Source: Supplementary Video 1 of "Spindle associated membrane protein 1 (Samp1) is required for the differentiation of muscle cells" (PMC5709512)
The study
The authors use mouse C2C12 myoblasts, which can be induced to differentiate into multinucleated myotubes by changing from proliferation medium (20% fetal bovine serum) to differentiation medium (2% horse serum). They made stable lines expressing short hairpin RNAs against Samp1, a transmembrane protein of the inner nuclear membrane, and test what its loss does in these cells.

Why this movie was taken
It compares the movement of living cells in three lines, shown side by side and labelled: Control shRNA (scrambled hairpin, left), Samp1 sh1 (middle) and Samp1 sh2 (right), the last two being independent hairpins against Samp1. Cells were grown to confluence before filming. Imaging is phase contrast (20x objective), with no fluorescent marker. The printed clock runs from 0 to 260 min in the usable frames. The paper describes 6 h of imaging on day 1 and 3 h on day 2 in differentiation medium; the clock suggests day 1, but the caption does not say. No scale bar is visible in the frames shown.

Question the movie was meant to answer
How do cells of the two Samp1 knockdown lines move over several hours, compared with control cells?

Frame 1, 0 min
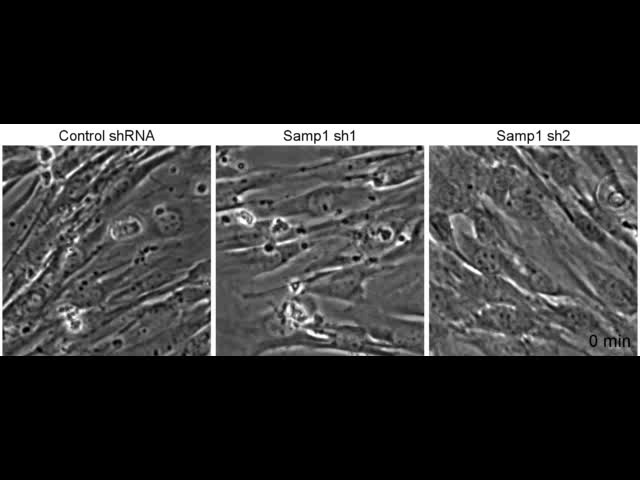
These are C2C12 myoblasts, mononucleated muscle precursors that normally crawl, align side by side and, once serum is lowered, leave the cell cycle and fuse into myotubes. Crawling depends on actin protrusion, adhesion and myosin contraction, and the nucleus, the largest and stiffest organelle, has to be carried along. In other cells, Samp1 sits in the inner nuclear membrane and associates with lamin A/C, emerin and the SUN proteins of the LINC complex, which couples the nucleus to the cytoskeleton and helps position it. The hairpins therefore test whether losing Samp1 changes how cells move in a crowded layer, either through this coupling or, alternatively, through altered signalling and differentiation state.

At the start, all three lines form dense layers of mostly elongated, spread cells, locally aligned as expected of confluent myoblasts. The axis differs between fields, probably local packing rather than a knockdown effect. Oval nuclei with dark nucleoli show in several flat cells, and I see no unambiguous multinucleated myotube. Phase-bright, rounded bodies in the control and sh1 layers, including a granular cluster in sh1, could be dividing, loosely attached or dying cells; a still frame cannot decide. Nor can it reveal speed, so this is only the baseline.

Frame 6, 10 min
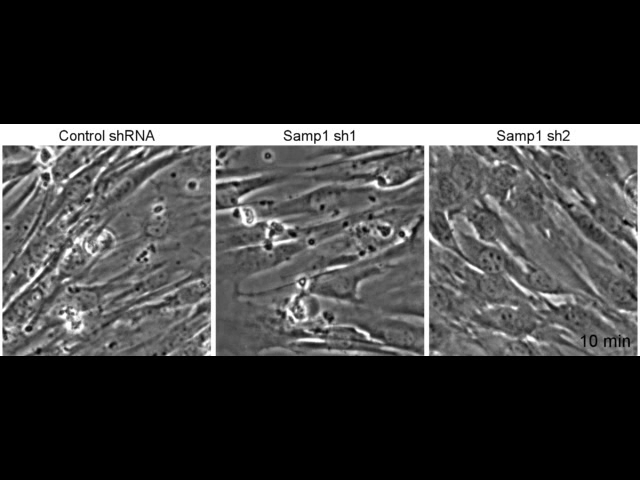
Cells in all three layers keep their neighbours and alignment over these 10 minutes, so crawling is still local adjustment within a packed sheet. The control shows the most displacement. One flat cell's nucleus travels about half its own width, probably carried by actomyosin flow and microtubule motors acting through the LINC complex, or simply moving with the whole cell body. The clearest nuclei in sh1 and sh2 shift much less, but a few cells over so short a time cannot establish a knockdown effect.

The fastest mover is the phase-bright oval body in the control, which travels about its own length, mostly in the second five minutes, and becomes rounder beside the aligned bundle. It is probably a loosely attached cell; mitosis is possible, but I see no clear separation into daughters. In sh2, a rounded, ring-like body slides to the field edge while the layer beneath stays put, suggesting passive drift. Such bodies should not count as myoblast migration.

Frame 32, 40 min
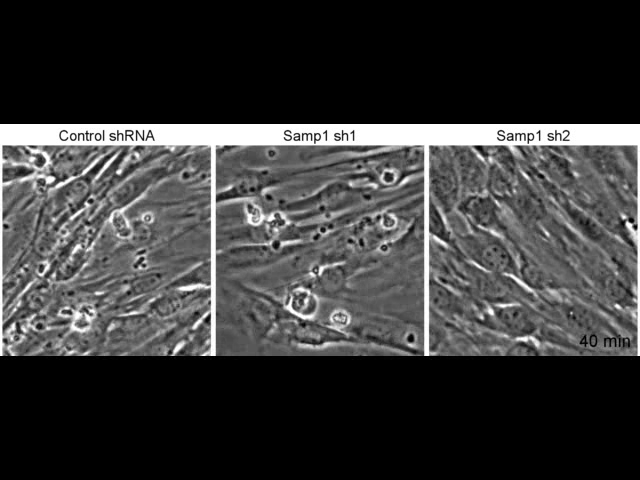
The cells keep remodelling locally without breaking up the layers, and the knockdowns clearly still move. In sh1, a spread cell in the lower half draws in its broad margin to a narrow tail while a neighbour's long, straight border emerges beneath it, so protrusion and retraction, and presumably actomyosin contraction, persist without normal Samp1.

In the control, the flat cell's nucleus travels most of its own width toward the aligned bundle. It outpaces the granules on or in the same cell, which hints at nuclear transport within the cytoplasm beyond whole-cell crawling. The clearest sh2 nucleus moves much less, though its neighbour contracts into a sharply outlined shape. Reduced nuclear coupling could explain this, but so could tighter packing.

The control's bright body follows the bundle's edge for over a length, staying compact, granular and undivided. This weakens mitosis; it is crawling while poorly spread or being carried by neighbours. Two sh1 bodies become rounder or brighter, probably from detachment or death.

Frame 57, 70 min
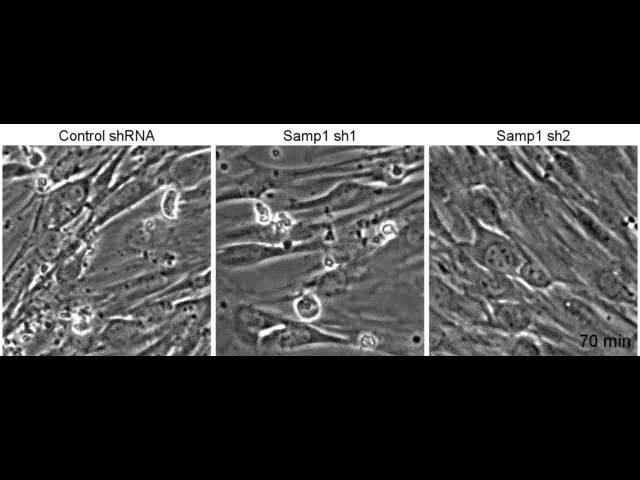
The control's bright cell is probably crawling under its own power rather than drifting. It covers nearly two of its lengths along the bundle's edge, mostly in the first 15 minutes, while bending, turning and flattening into a crescent. It passes a small ring-like body that stays behind, which argues against fluid flow. Actomyosin contraction with brief, weak adhesions would suit this compact, amoeboid-like movement, but the cell is unusual among its spread neighbours.

The flat control cell's nucleus now stalls, while a cluster of granules separates from a companion granule and travels away from it by about a nuclear width. Cortical flow could carry them if they lie on the cell surface, or microtubule motors if inside. This pause weakens my earlier contrast with sh2, whose clearest nucleus also stays nearly still as surrounding borders reshape.

In sh1, the lower cell withdraws its long upper edge and re-forms as a tapered body with a bright rim, so knockdown cells still extend and retract. The large rounded sh1 cell becomes smoother without dividing.

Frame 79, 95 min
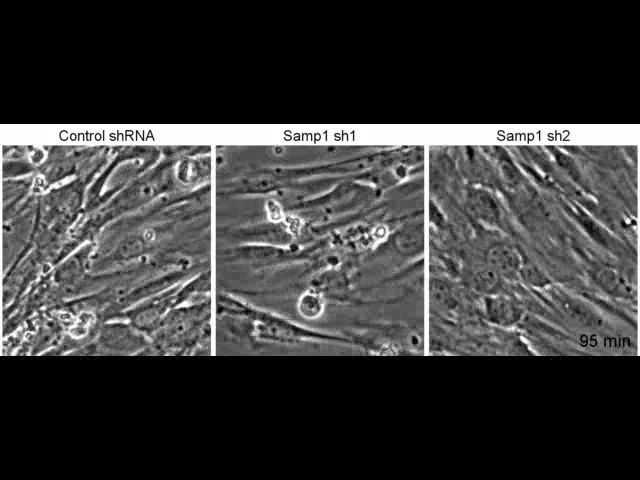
The control's bright cell now changes direction and crosses the bundle's edge, leaving the border it had followed. It puts out thin processes at first, pivots and narrows, then in about 10 minutes passes onto the far side and rounds up beside a neighbour's nucleus. Processes plus turning support active crawling, probably over its neighbours' upper surfaces. It remains undivided. Nearby, the flat cell's nucleus and the small ring-like body shift together away from the bundle by about a third of a nuclear width. A dark granule beside that nucleus shifts much less, so movement of the whole cell and movement of the nucleus within it cannot be told apart.

In sh1, a spindle cell's trailing border draws in along the alignment axis, while the lower cell lengthens into a long straight edge. Contraction and extension therefore persist without normal Samp1. The large rounded cell stays put and undivided.

In sh2, sharply outlined cells lose their bright rims, probably by flattening, although a focus change could contribute. The clearest nucleus barely moves. Another nucleus lies close by, but fusion cannot be inferred.

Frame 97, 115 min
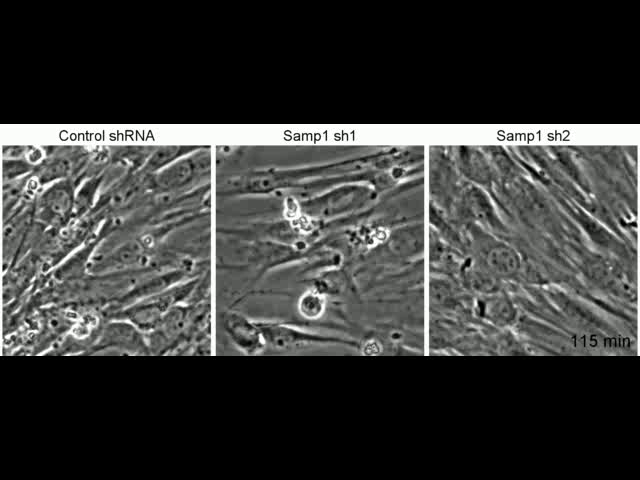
The control's bright crawling cell keeps going and leaves the field: it passes over its neighbour's nucleus, is half out at 100 min and gone by 105 min, uncovering that nucleus. It stayed compact and undivided for the whole stretch in view, which again fits a loosely attached cell crawling over others rather than a dividing one. Nearby processes withdraw, while the flat cell's tracked nucleus hardly moves.

Elsewhere contraction at cell rears and margins dominates, and it clearly still works with Samp1 depleted. In sh1, a spindle cell's long margin detaches mostly within the first five minutes, shrinking to a bright knob and then to a short tail. Release of adhesions under myosin tension probably explains this speed. The adjoining pair of bright bodies and a nearby granule all shift along the alignment axis, but the upper body moves about three times as far as the granule, so they probably ride on different cells. The lower sh1 cell's rear loses its straight edge and gathers into a compact body near the field margin, while its opposite end stays drawn out.

The clearest sh2 nucleus also stays nearly still as surrounding borders reshape and a neighbour flattens. Nuclear stillness therefore does not distinguish knockdown from control over this interval.

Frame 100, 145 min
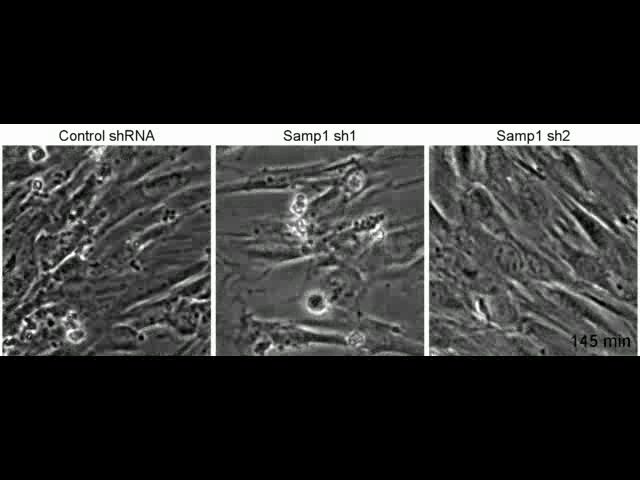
Cells in all three lines keep remodelling their margins along the alignment axis, but this is a half-hour jump with softer detail, so neither speed nor the identity of every cell can be followed.

In the control, the flat cell's pointed border beside the bundle is no longer visible and the bundle's bright edge has shortened, probably through retraction or flattening of the margins. The small ring-like body lies closer to the bundle. The tracked nucleus can no longer be identified, so its movement is unknown.

In sh1, cells have drawn back far enough that smooth, featureless area roughly doubles, from about 4-5% to 9% of the field, although the softer focus may exaggerate this. The arched cell border is lost and a granular, rounded body sits near its former end. The cell may have detached and rounded up, for mitosis or death, or a loose body may have arrived. The large rounded cell looks smaller and more uniform but remains in place and undivided. The nearby granule cluster has stretched along the axis, probably drawn by cells beneath.

In sh2, neighbouring borders reshape while the clearest nucleus shifts only slightly, so knockdown layers still remodel.

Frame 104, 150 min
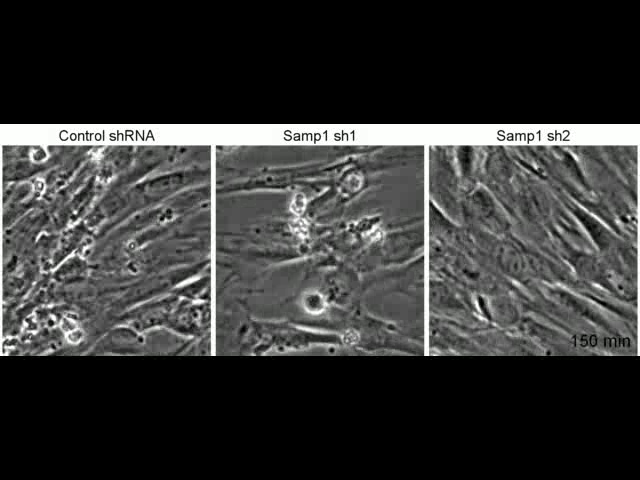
Over these five minutes the cells of all three lines make only small adjustments and keep their neighbours and alignment. The image is sharper than at 145 min, so newly crisp borders need not be new structures.

In the control, the bright bundle edge stays in place, so whatever retraction shortened it earlier has paused. The adjoining bright body looks more like a ring, and the granular body beside the lower rounded cell looks broader and more angular. They may be reshaping slightly, but neither clearly travels or divides.

In sh1, the granular body near the lower margin shifts by roughly a third of its width along the alignment axis. The large rounded cell and the upper ring-like cell shift less, in the same direction, while the paired bright bodies barely move and a mark fixed on the dish stays put. This suggests local carriage by cells beneath rather than drift of the whole field. In sh2, the clearest nucleus shifts by only a fraction of its width, along with a neighbouring nucleus, so local tissue movement is as likely as active nuclear transport.

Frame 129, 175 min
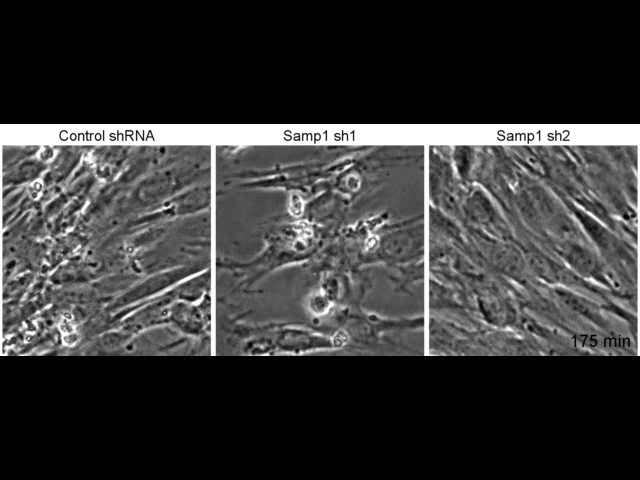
Contraction is now reshaping whole sheets of cytoplasm. In sh1, a broad cell around the granule cluster gathers inward after 155 min. By 165 min a curved margin has formed beside the cluster, and by 175 min it has become a wide concave arc held between drawn-out processes. Such arcs typically form when actomyosin tension pulls an edge between remaining adhesions, so Samp1-depleted cells still contract strongly. Smooth area grows from about 10% to 14% of the field; it could be a very thin neighbour or a gap. The large rounded cell becomes granular and less evenly bright as a dark body beside it becomes more compact. It remains undivided, and early re-spreading or death are both possible.

In the control, the bundle's upper edge sharpens until about 170 min, then breaks into short segments, probably as cells slide or flatten. Spindle cells draw out longer, straighter borders, and a broad granular cell near the lower margin gathers into a compact, dark body by 170-175 min, so strong contraction is not confined to the knockdown.

In sh2, a dark, sharply rimmed spindle cell keeps its shape. The folded border beside it smooths by about 165 min and the neighbouring nucleus becomes distinct, probably as that cell flattens, while the clearest nucleus looks rounder and shifts only a fraction of its width.

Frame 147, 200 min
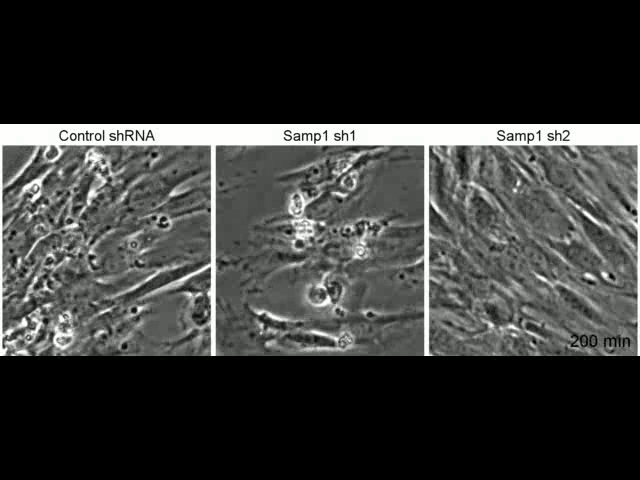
Cells in control and sh1 are now pulling margins in faster than neighbours fill the space. In sh1, the long upper process withdraws mostly in the first 10 minutes. The concave arc beside the granule cluster is lost by 190 min, probably as its anchoring processes release, and the lower-left cell then narrows into a tapered, bright-rimmed body. Smooth areas widen around them, favouring gaps over intact spread cells, though very thin lamellae remain possible.

The control does the same: between 185 and 190 min a cell near the lower right withdraws, leaving a smooth patch beside a compact, dark cell. A thin, straight process later stretches across the loosened bundle. Contraction is therefore not specific to knockdown.

The large rounded sh1 cell's dark neighbour rounds up against it; both existed beforehand, so this is not evidence of division. A bright body leaves the nearby granule chain and rounds up, probably losing adhesion.

The sh2 layer stays continuous, with modest border reshaping, so the two knockdowns differ here, perhaps through local density.

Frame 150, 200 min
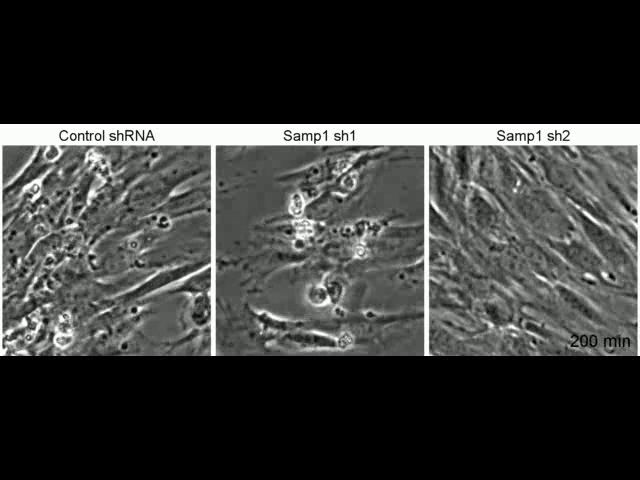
The cells did not visibly change in any of the three lines, because the printed clock stays at 200 min and the same moment is shown again. No biological time has passed, so this stillness is not a pause in crawling or contraction, and it says nothing about how losing Samp1 affects movement. The control's thin process across the loosened bundle, the paired rounded cells in sh1 and the aligned sh2 layer all keep the same shape and position.

The open questions from the last note therefore stand: whether the smooth areas in sh1 and the control are true gaps or very thin lamellae, and whether the rounded sh1 cells are dying or will spread again. Only later time points can decide.

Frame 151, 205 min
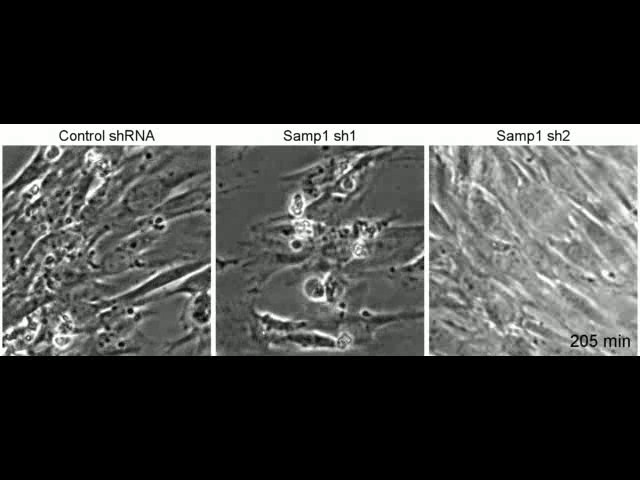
Cells in all three lines hold their positions and alignment, and only small margin adjustments show. The whole sh2 field brightens at once, which points to illumination or exposure, so its paler cytoplasm should not be read as flattening. Beneath that shift, the long sh2 borders and two small bright bodies barely move. A compact granular body between sh2 neighbours, already faintly present, now stands out more sharply; its surface may be drawing up, or the focus may have changed.

In sh1, the rounded pair remains together and undivided. The brighter partner shifts by about a quarter of its diameter toward the cells around the granule cluster and looks smoother, while the other stays put, so the two are not rigidly joined. Neither has re-spread, but death is still unproven. The smooth areas persist without a neighbour visibly crawling in, mildly favouring gaps over thin lamellae.

In the control, the thin process across the loosened bundle breaks into two segments, probably by partial retraction or thinning at its middle. The small ring-like body stays in place near the flat cell but turns into a plain dark spot, most simply a change in focus. Nothing here separates knockdown motility from control.

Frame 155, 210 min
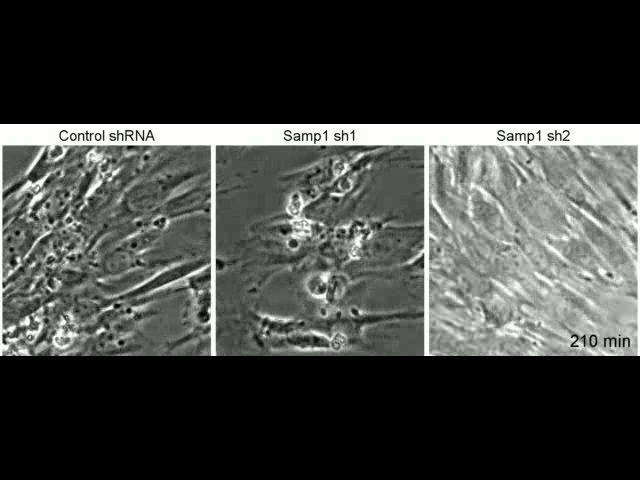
Cells keep adjusting their margins locally in all three lines, and no layer changes its overall alignment. In sh2, the compact granular body between neighbours loses its sharp outline within these five minutes, through flattening or a change of focus. A curved border nearby also fades, while a cell below shows a broader bright edge. The field is paler again, but these changes are too local for illumination alone and suggest modest remodelling in the Samp1-depleted layer.

In sh1, the upper pair, the granular cluster and the lower bright body shift slightly the same way, by more than a mark fixed on the dish, whereas the large rounded pair does not follow, favouring local carriage. Its partners look more distinct and remain unspread. A faint arc beside them is clearer, so part of that smooth area may be a thin lamella, weakening my preference for gaps.

In the control, the compact cell beside the smooth patch moves partly out of the field, so its narrower look need not be further contraction. It leaves a ragged, spotted fringe along the patch, probably trailing membrane or retraction fibres, and no neighbour fills the space.

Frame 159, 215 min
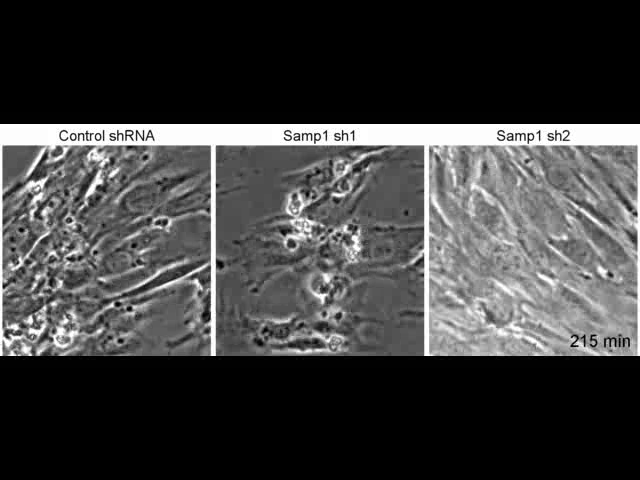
Rapid margin withdrawal resumes in sh1. The lower cell's long straight process, still reaching toward the field edge at 210 min, is mostly gone five minutes later, while its body stays in place. Adhesion release under myosin tension would suit this speed, though sudden thinning could also hide the process. The nearby granule cluster gathers into a brighter, more compact mass, probably as the cell or debris beneath it draws together. The large rounded pair stays together and unspread. The arc beside it is less distinct, so it no longer supports a thin lamella.

In sh2, the field darkens again, confirming that its paleness was optical. Borders there still hold their alignment, but a bright notch between two neighbours narrows and partly disappears, suggesting slight local flattening or retraction.

In the control, the small bright body beside the flat cells elongates with little travel, while the spindle cell's long border persists. Margin withdrawal is most evident in sh1 here, but in too few cells to attribute it to Samp1 loss.

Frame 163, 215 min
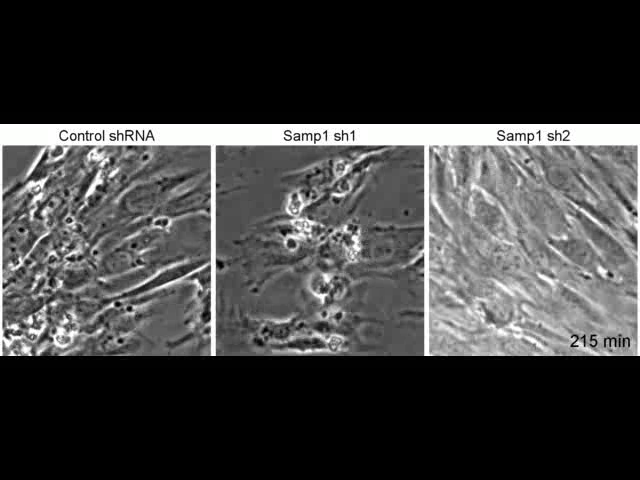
The cells did not visibly change in any of the three lines, because the printed clock stays at 215 min and the same moment is shown again. No biological time has passed, so this is not a pause in crawling or contraction, and it cannot be used to compare the knockdowns with control.

The held view leaves the earlier questions where they were. In sh1, the rounded pair is still together and unspread, the granule cluster stays compact, and the lower cell's process remains withdrawn or too thin to see. The sh2 layer is still continuous and aligned, while smooth areas lie beside the cells in both sh1 and the control. Whether those areas are bare substrate or very thin lamellae, and whether the rounded sh1 cells are dying, needs later time points.

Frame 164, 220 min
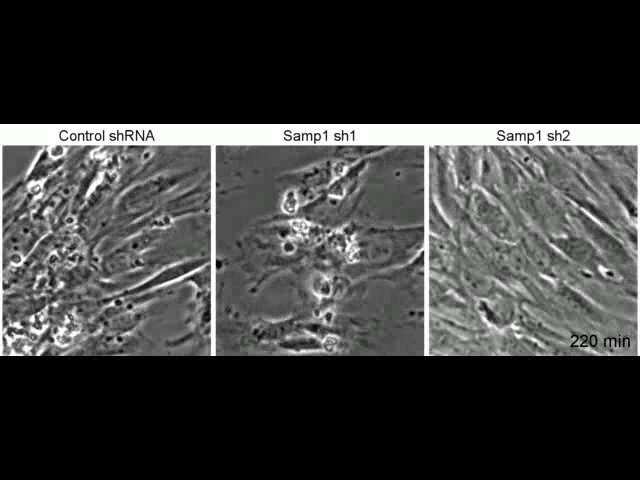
Cells in all three lines keep their alignment and make only local adjustments, the clearest of them in sh1. There the large rounded pair loses its two-lobed look: one partner becomes a smaller, compact bright body while the other fades to a faint outline. Shrinkage with loss of adhesion would suit a dying cell, but the fading partner could equally be flattening or leaving focus, so death remains unproven. The ring-like body above and the bright body at the lower cell's end shift slightly the same way. Part of this is a small shift of the whole field, since marks fixed on the dish move too, but these bodies move farther and the rounded pair does not follow, which suggests local carriage by cells beneath. The granule cluster moves hardly more than the field itself. The lower cell's process does not return.

In sh2, a dark, crescent-shaped structure with a bright rim stands out more strongly between neighbours. It was already there, and the whole field darkens and sharpens, so cell thickening is possible but not needed to explain it. Most long borders stay put.

In the control, the spindle cell holds its long border, and no neighbour fills the smooth patch.

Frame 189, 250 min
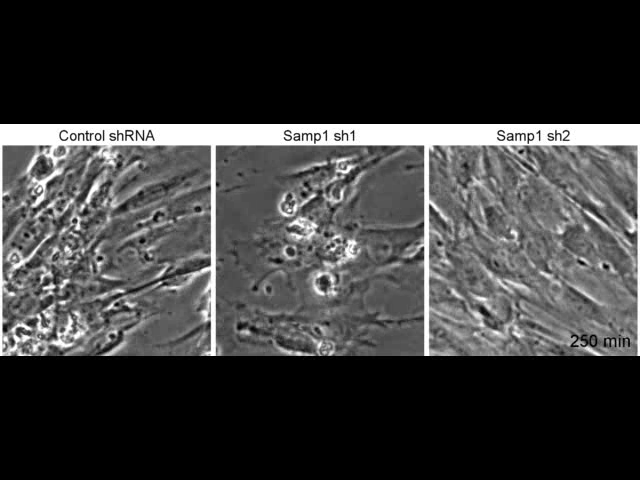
Protrusion resumes in Samp1-depleted sh1, so the withdrawals seen earlier were not one-way collapse. A long, thin process again spans the lower cell's margin by about 230-240 min, perhaps by actin-driven extension or by thickening of a very thin remnant, and one end then draws back by 250 min. The process I called lost at 215-220 min may therefore have been reversible or only too thin to see. Above it, the rounded pair becomes a single halo-rimmed sphere without re-spreading. A small dark body travels toward the neighbouring arc while the sphere stays put, suggesting loose drift.

In sh2, an oval nucleus sharpens and shifts about a third of its width, with two small dark bodies following. Nearby borders move less, suggesting that the cell moves with its nucleus. Other sharp rims fade, probably through flattening.

The control contracts more visibly. Between 235 and 240 min a smooth strip opens between the bundle and a flat neighbour with an oval nucleus, sharply edged and crossed by a dark strand, probably as facing margins part. The spindle cell that had held its long border thins to a narrow thread over part of its length by 250 min, again suggesting retraction. A granule cluster strings out along the alignment axis, suggesting directed transport or surface flow.

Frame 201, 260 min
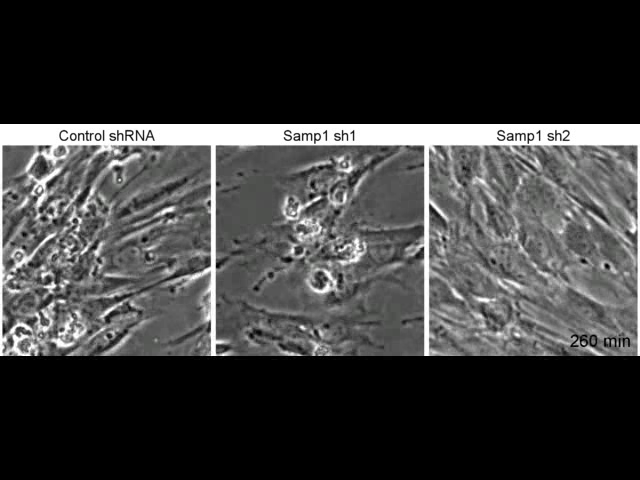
Margin withdrawal now widens the smooth strip in the control, so rapid contraction is again not peculiar to the knockdowns. Between the bundle and its flat neighbours, the far cell edge pulls back within about five minutes, turning the narrow strip into a broad smooth patch beneath an arched, bright border, with a thin strand across it. By 260 min a small bright body on a dark stalk projects from the arch, perhaps a bleb or a retracting process. The spindle cell nearby remains drawn out into a thread. The flat cell's nucleus below stays almost still while these borders move.

In sh1, the arc below the granule cluster collapses by 255 min into a beaded strand, which then straightens. This resembles a thin process or retraction fibre under tension, so the small dark body I called loose drift may have been attached to it. The halo-rimmed sphere becomes lobed and granular without re-spreading, which favours death over recovery, though blebbing remains possible.

In sh2, a bright fold between neighbours flattens and cell outlines sharpen, but the layer stays continuous.

